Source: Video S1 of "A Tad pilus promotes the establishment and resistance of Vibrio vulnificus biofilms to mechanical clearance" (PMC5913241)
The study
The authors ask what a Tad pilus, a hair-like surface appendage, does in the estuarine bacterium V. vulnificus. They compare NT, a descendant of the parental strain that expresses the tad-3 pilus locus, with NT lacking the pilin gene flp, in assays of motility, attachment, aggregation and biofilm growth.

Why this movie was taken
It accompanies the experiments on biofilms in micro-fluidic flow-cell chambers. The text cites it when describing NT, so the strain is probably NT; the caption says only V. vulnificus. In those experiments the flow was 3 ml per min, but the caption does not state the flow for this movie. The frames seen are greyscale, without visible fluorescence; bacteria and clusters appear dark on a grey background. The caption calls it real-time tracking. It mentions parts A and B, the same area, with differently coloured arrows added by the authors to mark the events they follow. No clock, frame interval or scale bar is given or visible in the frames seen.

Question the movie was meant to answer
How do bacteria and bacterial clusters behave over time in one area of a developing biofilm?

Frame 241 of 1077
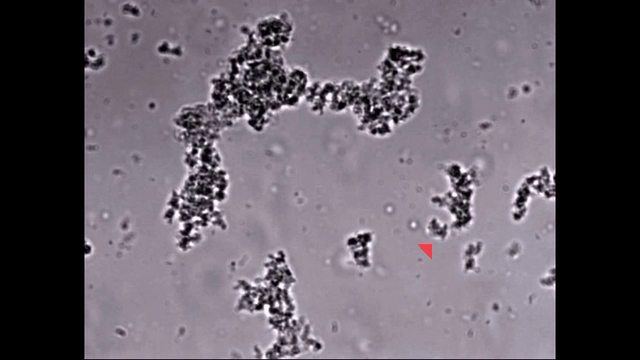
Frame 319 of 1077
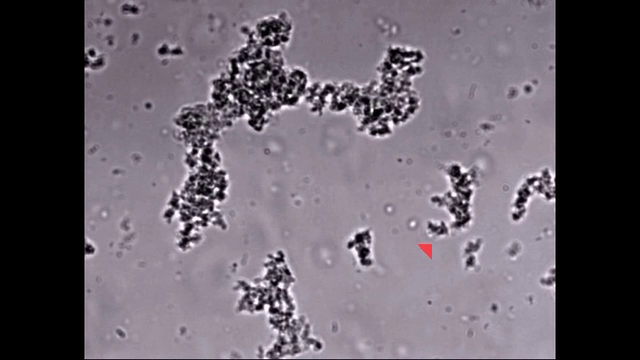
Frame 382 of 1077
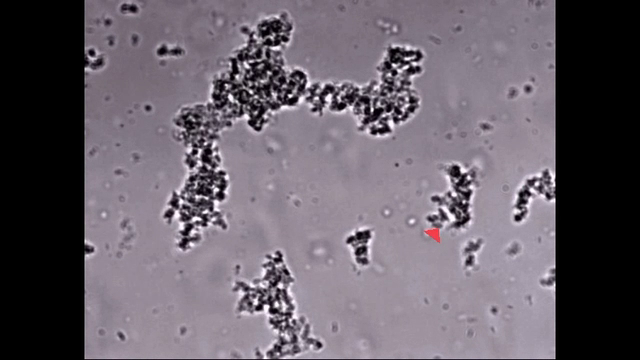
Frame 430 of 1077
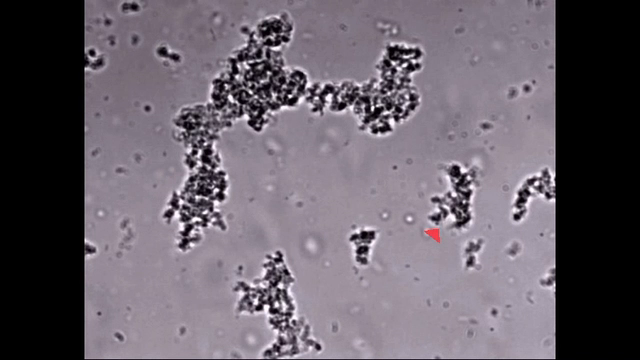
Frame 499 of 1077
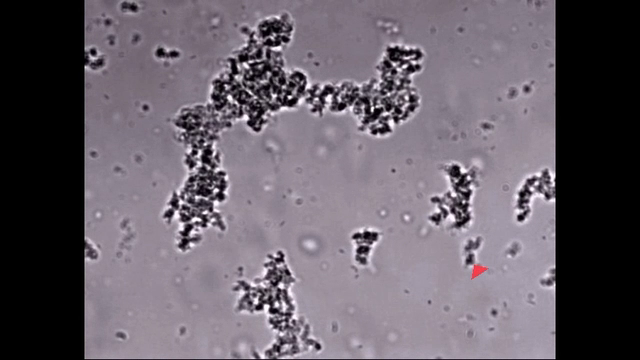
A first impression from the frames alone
The first clump closes its last gap in a sudden step after a long pause. Seen: the clump lingers beside the tip and a bright gap is still open at frame 369. By frame 399 its inner end meets the flank, and it stays joined to the end. The earlier frame-by-frame reading puts the step at 381-383, about two-thirds of a cell length, with no jump around it. The sheets here show only before and after. Known: Tad pili extend and retract in Caulobacter. Inference: tether shortening, snap-in by short-range adhesion or a flagellar kick would all fit. This movie cannot choose between them, and a single event could be chance.

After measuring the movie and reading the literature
A bacterial clump snaps onto a larger cluster
In one of two joining events measured in one movie, a small clump of Vibrio vulnificus jumped about two-thirds of a cell length within two movie frames and then stayed joined to a larger cluster, within the range of speeds of cells swimming nearby and probably too fast for a pilus reeling in at the speeds measured in another bacterium; the cause was not tested.

The tests that would settle the cause could not be run: the paper has one movie, with no pilin mutant, no flagella-free strain and no labelled pili. What follows rests on one event, seen in one of two captures measured.

A small clump of V. vulnificus joins a branched cluster. The first reader saw the gap close suddenly, and the jump is real. Between frames 381 and 383 the clump moved 4.2 px and turned 9 degrees, against a usual step of 0.26 px. Neighbours and target stayed still, the rest of the field changed normally, and the authors' arrow did not move then. In frames 300-381 the clump was never joined; afterwards it was joined in 88-100% of frames at one threshold. Stricter thresholds give a join in under half of frames or none, so the bridge is faint and narrow, and much of the bright slot stays open. Wandering over 100 frames fell from 88 to 1.3 square pixels.

The clump was not still just before. It slid about 9 px over frames 321-369, then moved in by 371 and fell back by 375.

The first reader said the movie could not choose between pilus shortening, snap-in and a flagellar kick. It makes one version unlikely. Thirty-five tracked swimmers cover a median 4.8 px in two frames; a faster one, read by eye, covers about 9. The clump covered 4.2 px in at most that time. V. vulnificus swims at tens of micrometres per second, whereas Caulobacter Tad pili move at about 0.1-0.3. Steady retraction at those speeds is too slow. The Vibrio Tad speed is unknown, so this is inference. A flagellar push or release of a strained hold, followed by sticking, fits best, but neither was seen.

Several measurements count against a special capture mechanism. The second arrowed clump's largest late step was 1.1 px. A free clump made steps of 2.4-3.0 px while turning over, with no target nearby. The lower fit at the jump means part of it may be tilt.

The source paper reports that small aggregates join larger ones, without kinetics (Fig 5). Delayed merging of neighbouring colonies is known in gonococci. The remaining new detail is a single frame-scale jump after a recoil. High-speed recordings of many captures in NT, flp and non-flagellated cells would test it.

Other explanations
Short-range adhesive snap-in alone (0.20): fits the lasting join and confinement. Against: about two-thirds of a cell length is long for contact forces unless appendages bridge it.
Tumble in depth followed by chance contact (0.12): lower fit at the step, and a free clump makes projected steps of 2.4-3.0 px while turning over at 731-747 with no target near. Against: those are a run of steps, this is a single one.
Collision by a passing swimmer (0.06): no in-focus hit was found; one passed about 30 px below. Out-of-focus cells are not excluded.
Steady Tad retraction through the final gap (0.04): direction and lasting contact fit, speed does not at Caulobacter values. It could have driven the slower slide at 321-369; untested.
Brownian step or flow gust (0.02): 17 times the usual rms, and free neighbours did not move.
Dropped or edited frame (0.01): field and neighbours ordinary.

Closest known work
Nearest: PMC4565587 (opened, passages). Gonococcal colonies near each other stay relatively immobile, then attract and merge after a random waiting time, modelled as pili linking and pulling. Same: wait, then join. Differs: species, pilus type, waits of minutes, no flagella. What is left as new: one frame-scale jump with a prior recoil in a V. vulnificus clump.
PMC5913241 (source, opened): same joining; no kinetics.
PMC6581867 (opened, passages): Caulobacter Tad pili step cells at about 0.3 um/s up to 500 nm, retract at about 0.1 um/s; a trapped bead springs back much faster on detachment. Single cells, not clumps.
PMC10653909 (opened, passages): V. vulnificus swimming speeds; no clump capture in the passages read.
PMC4263163 (search abstract only): type IV pilus slingshot in single Pseudomonas cells.
PMC8132470 (search abstract only): model of pilus-driven aggregate dynamics.

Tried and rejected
Rejected: frame splice, global drift, target movement. The 369-371 jump coincides with the arrow being moved, so centroid values there are unreliable; an arrow-free line still shows advance and recoil. Second capture searched for the same step: 1.09 px at most. A third track at the left edge failed (constant output) and was discarded, so captures there were not counted. Steps at frames 1-7 in other tracks are start-up errors. Arm box shifts of up to 0.7 px at 397-401 come after the step and may include the clump itself. The swimmer tracker missed at least one fast cell. The scale (cells 1 x 2 um, free cells about 6 px) is inferred and not used in the speed ratio.

